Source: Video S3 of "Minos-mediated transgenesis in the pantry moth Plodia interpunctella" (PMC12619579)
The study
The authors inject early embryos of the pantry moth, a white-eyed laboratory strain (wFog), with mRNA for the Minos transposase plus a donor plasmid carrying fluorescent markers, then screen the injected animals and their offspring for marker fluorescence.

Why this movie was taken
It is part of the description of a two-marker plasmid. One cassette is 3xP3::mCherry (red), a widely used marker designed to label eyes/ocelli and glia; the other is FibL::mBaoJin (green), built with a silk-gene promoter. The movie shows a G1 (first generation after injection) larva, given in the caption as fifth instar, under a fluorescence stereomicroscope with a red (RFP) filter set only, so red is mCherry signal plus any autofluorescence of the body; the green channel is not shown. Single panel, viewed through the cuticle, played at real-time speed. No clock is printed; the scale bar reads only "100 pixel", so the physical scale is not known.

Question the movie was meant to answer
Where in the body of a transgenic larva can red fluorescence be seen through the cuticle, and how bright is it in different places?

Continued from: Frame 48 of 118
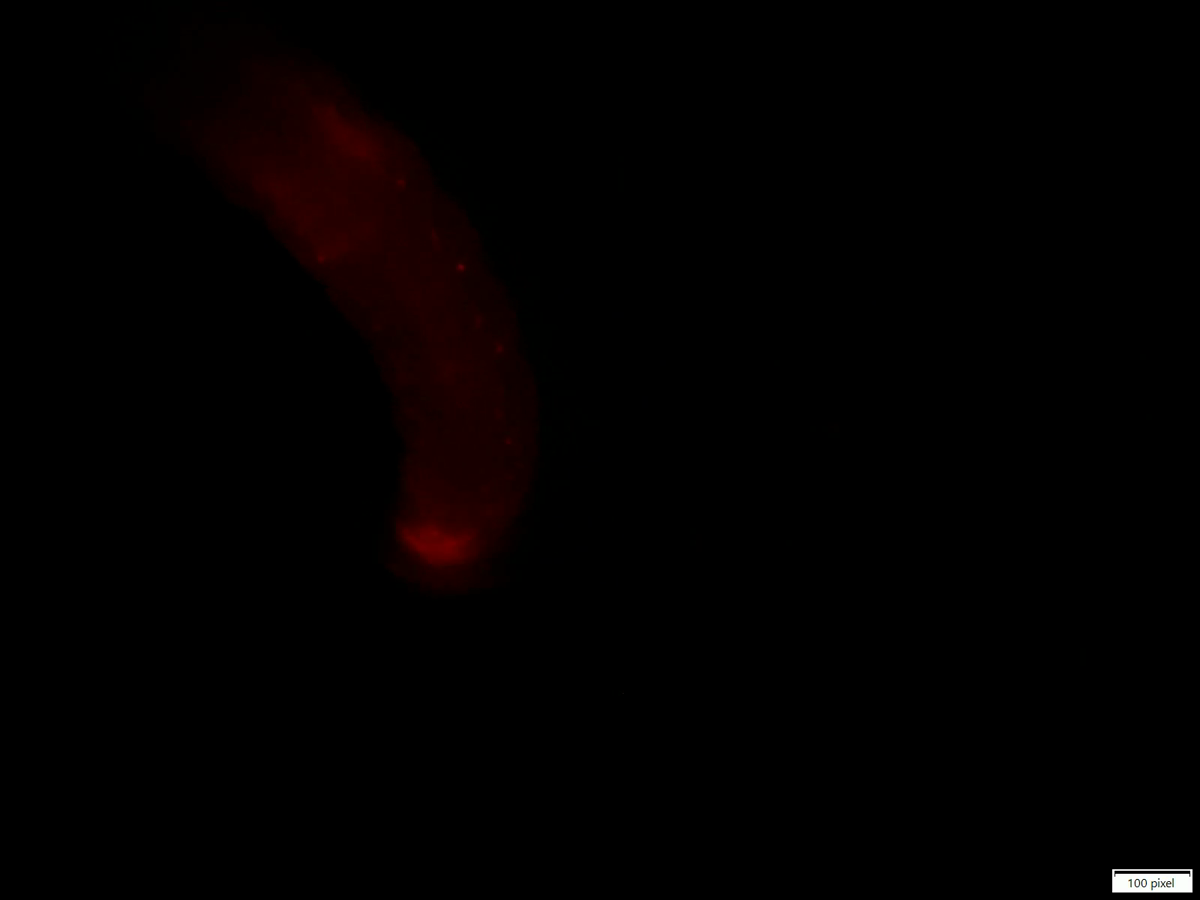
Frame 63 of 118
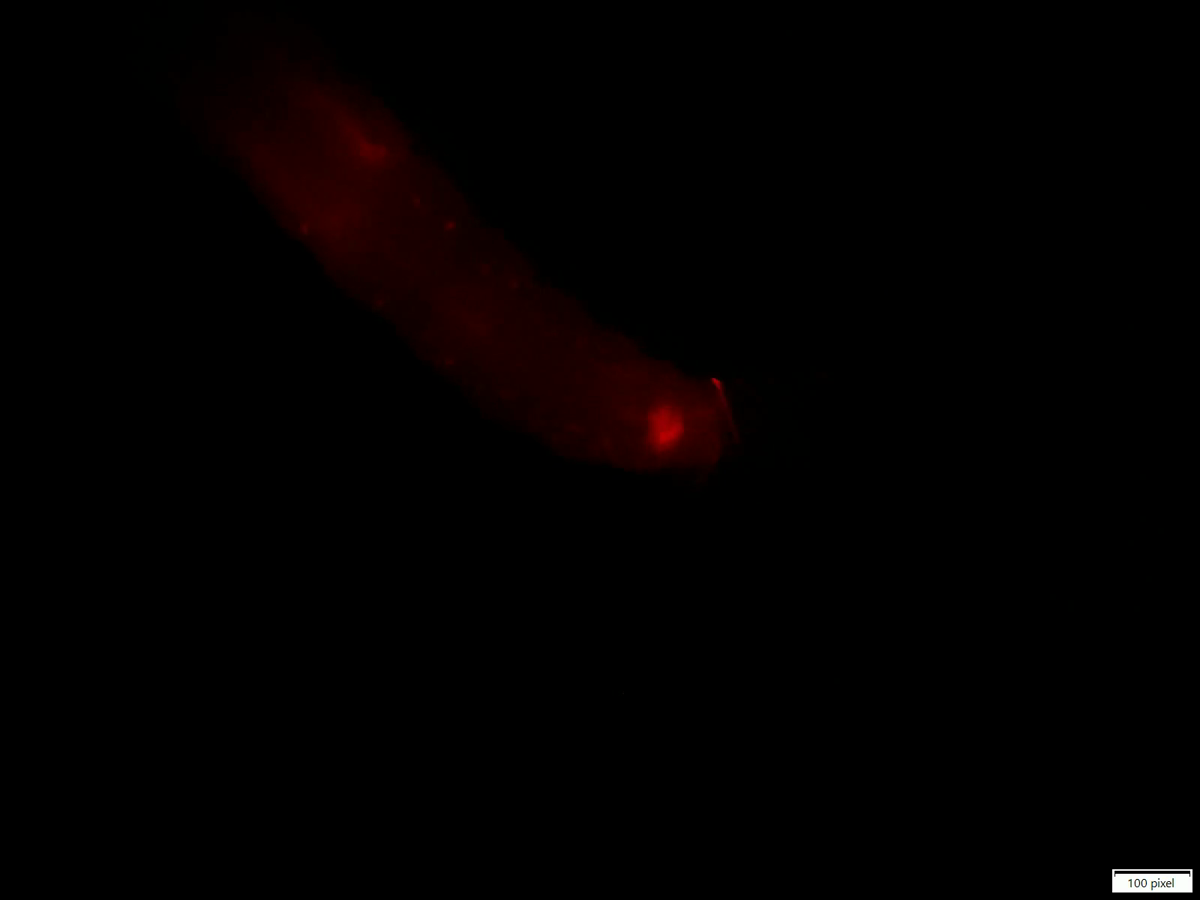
The larva turns its head toward one flank, brings it back, then turns it the same way again, slowing by the end, while the brighter trunk stretch only drifts with the dish. Flank muscles near the head probably alternate on a braced trunk, as in a searching caterpillar.

At the slower ends of the turns, a bright point marks one side of the head, and a dim, curved strand joins it toward the source. The point is tiny but peaks as bright as the source, or slightly brighter. In other larvae with these cassettes this strand and point are a nerve and its ocellus, so mCherry is probably strong in the stemmata as well as in the brain. When the head moves, the point becomes a line along the direction of swing, which is smear.

The source is compact and faintly notched after each turn, and broad when the head swings back. Smear and viewing angle probably both contribute. A notch returning when motion is slow supports mCherry in the paired lobes of a brain.

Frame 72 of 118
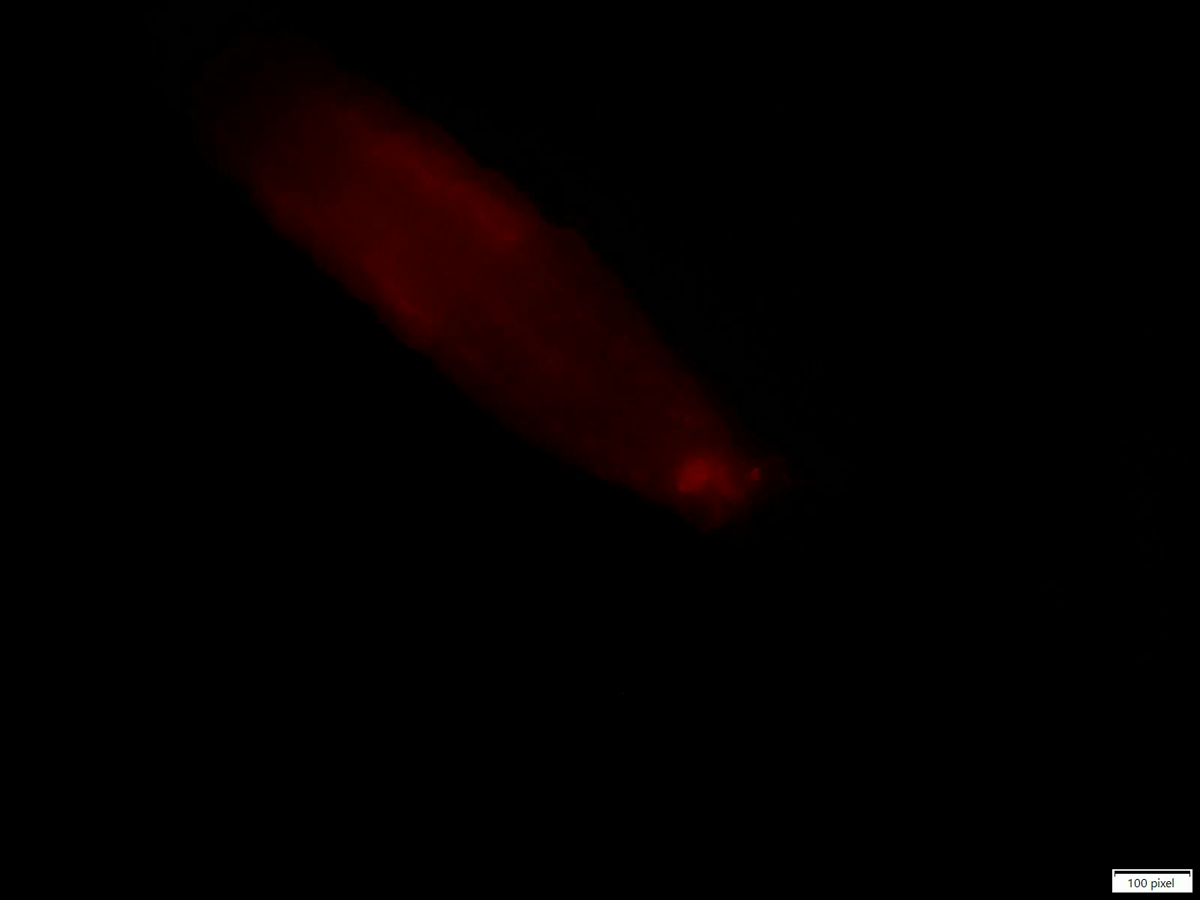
The larva finishes its head swing, slows nearly straight, then begins its second forward crawling step. The brighter trunk stretch advances by about one body width between the pause and the end of this interval, while the head moves less than half as far, so the segments between shorten. The trunk there widens by more than a third. Specks on the dish stay still, so this is the larva's own movement. A contraction starting at the rear and travelling to the head is how caterpillars crawl (PMC12015574), and longitudinal muscles shortening a body of nearly constant volume would cause the bulge. The flank spots vanish as the bulge leaves focus.

The trunk signal becomes two long, diffuse streaks, one toward each flank. This suits the paired posterior silk glands, carried forward with the body.

The tip narrows and forks, with the bright point on one branch. A dimmer arm runs from the source toward that point. The arm is probably the nerve between brain and stemmata, and the fork the sides of the head capsule seen obliquely.

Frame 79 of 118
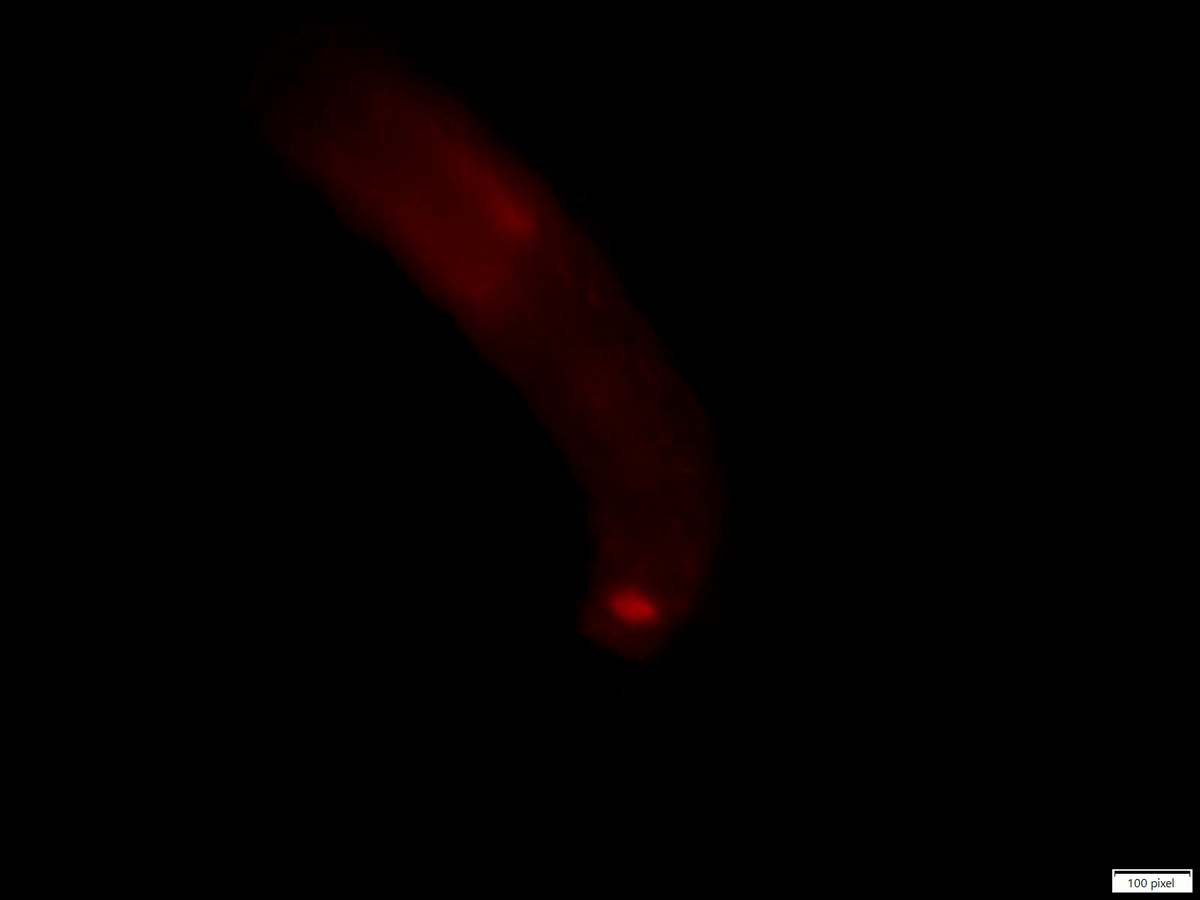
The larva completes the step. The segments behind the head lengthen and slim as the head pushes out by about one body width, then the head sweeps steadily to one flank. In a fluid-filled body, relaxing longitudinal muscles lets hemolymph pressure stretch the segments, probably helped by circumferential or oblique muscles. Inner-flank muscles would then pull the bend, though returning focus exaggerates the reshaping. The trunk first gains a little more ground, then slides back; earlier slides of this kind followed the dish, so this one is probably passive too.

The brighter trunk stretch regains its abrupt front edge and a streak on one side as flank spots reappear, so the organ is unchanged and only focus and position shifted. The edge fits the front limit of FibL activity in the silk glands, and the streak is roughly three to four times brighter than the trunk ahead of it.

The source loses its dimmer arm and is compact during extension. It becomes a band along the swing, largely smear, then a crisp oval lying crosswise, with the dim, blunt head beyond. A short, wide organ such as an mCherry-containing brain fits.

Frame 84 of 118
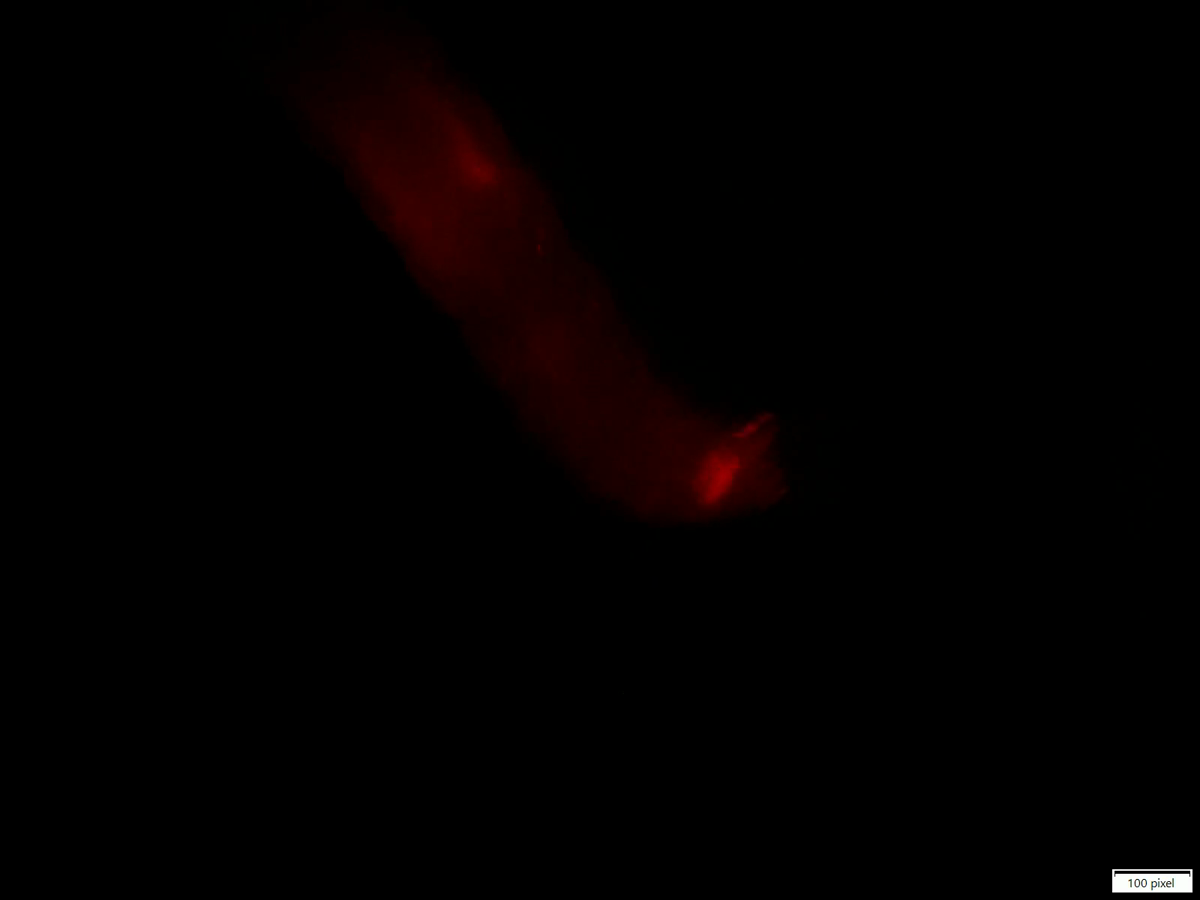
The larva throws its head from one flank through the midline to the other. The swing is fast, but the head then creeps through the last part of the bend while the trunk continues its slow drift toward the tail, probably still carried by the dish. Inner-flank muscles near the head probably shorten quickly and then hold tension against a braced trunk.

The source is compact either side of the swing and a band only during it, which again points to smear. At the end it lies crosswise, though some of that may be renewed motion.

A sharp, bright line at the rim of the head is about as bright as the source at first, then changes its angle. It stays long when the source is already compact. Stemmata and the outer part of their nerve form such a curved, bright line even in still heads of other larvae with these cassettes, so the line need not be smear or a moving appendage. Turning of the head capsule relative to the brain behind it would change its angle.

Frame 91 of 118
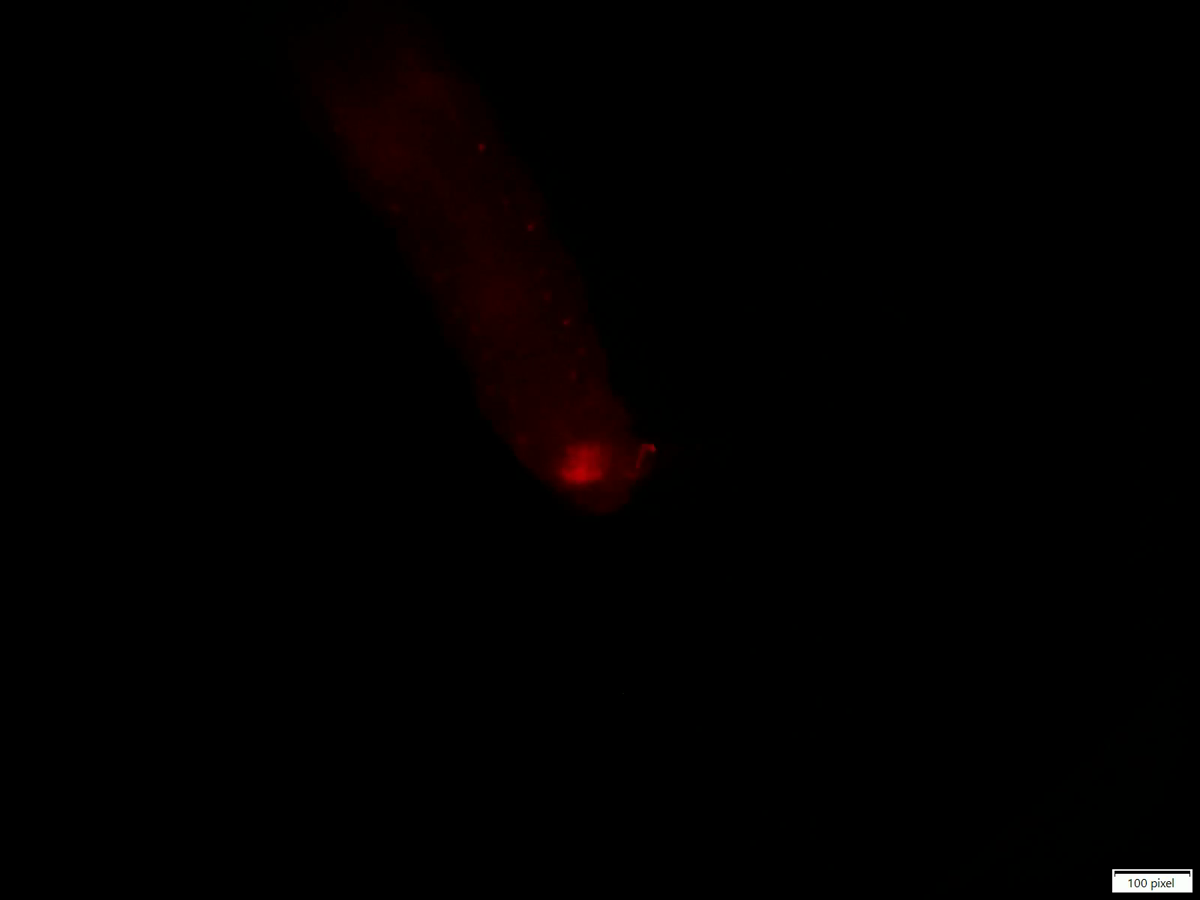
The larva swings its head through the midline to the opposite flank, lets the trunk pivot after it, then turns the head part-way back and slows. Flank muscles near the head probably lead, with more distant segments following. The dish's rim now enters the field on the side toward which the head points, which shows that the dish is moving toward the larva's tail and carrying the trunk with it.

As the head slows, the source changes from a crosswise band to a compact, notched patch, again fitting mCherry in the paired lobes of a brain. A thin hooked line ending in a bright point stands out on one side of the head while the notch stays crisp, so smear of the whole head cannot explain it. This is the curved shape of the nerve and stemmata in other larvae with these cassettes.

The brighter trunk stretch dims and loses its edge as it is carried toward the dim margin of the field, so lighting and focus explain at least part of the loss. The flank spots sharpen meanwhile. They are unevenly spaced and crowd toward the head, which weakens my "one per segment" reading and favours bristle bases or sensory-organ glia over spiracles alone.

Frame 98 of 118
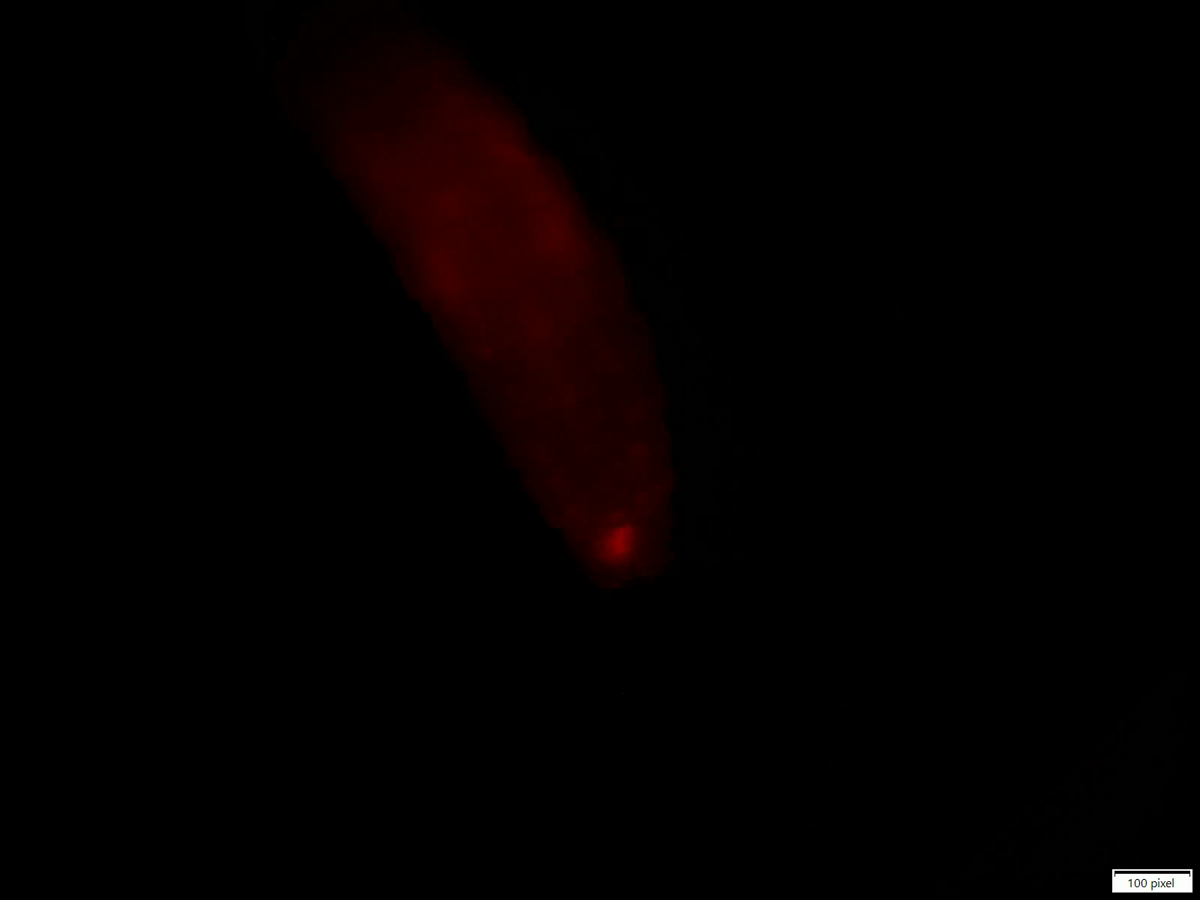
The larva pauses, then starts its third forward step. The trunk broadens by about half and its brighter stretch starts forward first; the head advances later and less, so the segments between shorten. This order suits a crawling contraction that starts at the rear and travels to the head, with the fluid-filled body bulging as it shortens. The dish's rim stays still, so the advance is the larva's own. Because the body remains wide as its outline begins to sharpen again, defocus alone is a poor explanation.

Before the surge, the hooked line shrinks to a short line and then a point while the source barely moves. The head capsule is probably turning on the neck, so that the nerve and stemmata of that side come to be seen end-on; leaving focus would have a similar effect.

The source ends smaller and elongated along the body. Motion toward the head probably smears it, and a brain seen more from the side could also narrow this way. The trunk again shows a diffuse patch toward each flank, as the paired silk glands would.

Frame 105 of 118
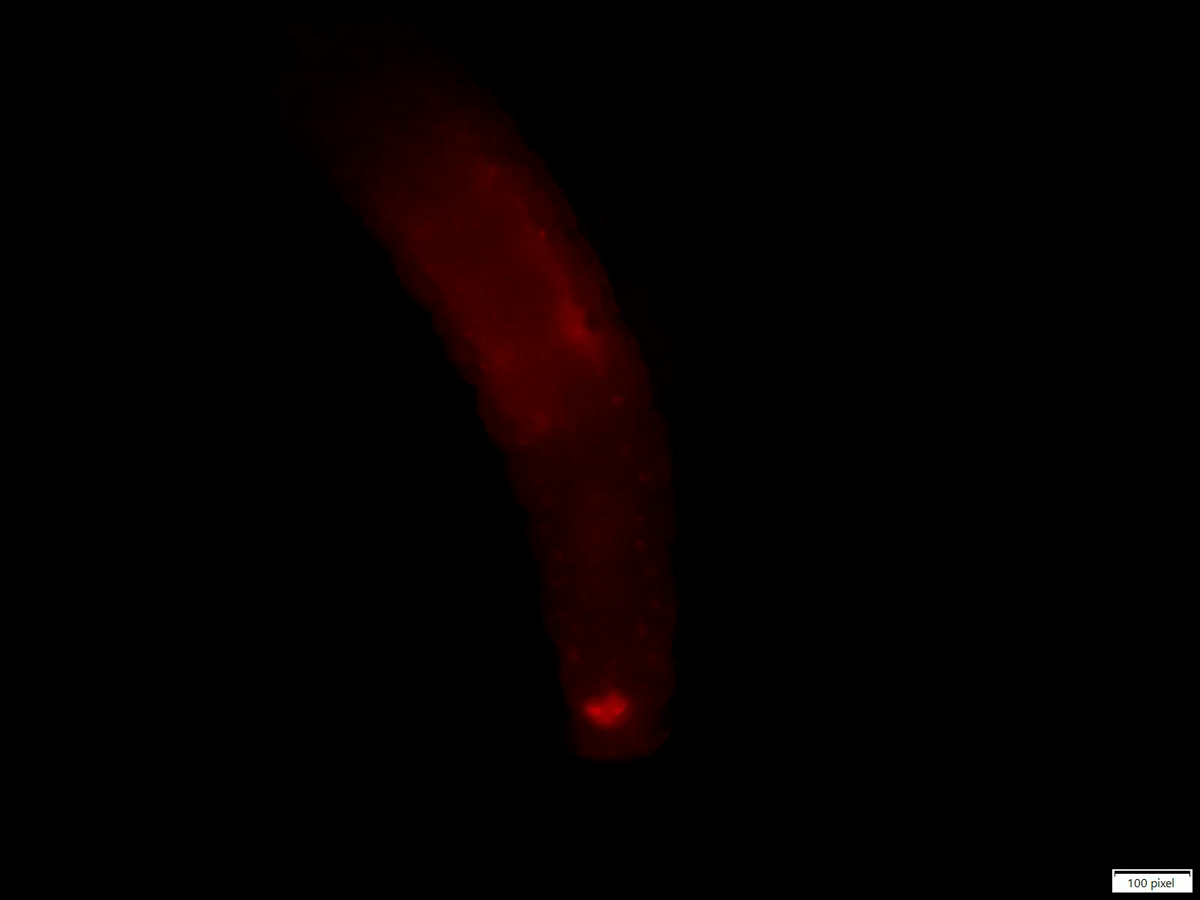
The larva completes the step by pushing its head out. The segments behind it lengthen and slim, then the head curls toward one flank and straightens again. Hemolymph pressure probably stretches these segments as their longitudinal muscles relax. The brighter trunk stretch keeps its forward shift and gains a little more. Since the pause before this step, head and trunk have each gained about one and a half body widths while the dish's rim stayed still, so this is a true crawling step, though the contact of the prolegs is not visible.

The source trails a dim arm along its path during the fast push, so smear probably explains some of the lengthwise elongation I read last time as a side view. Once the head slows, it becomes a crisp, notched patch with two joined lobes lying crosswise, while the flank spots are sharp too. This is among the better views supporting mCherry in paired brain lobes. The stemmata show only weakly here, at the edge of the head.

The silk-gland region regains its abrupt edge and flank streak, so its arrangement persists.

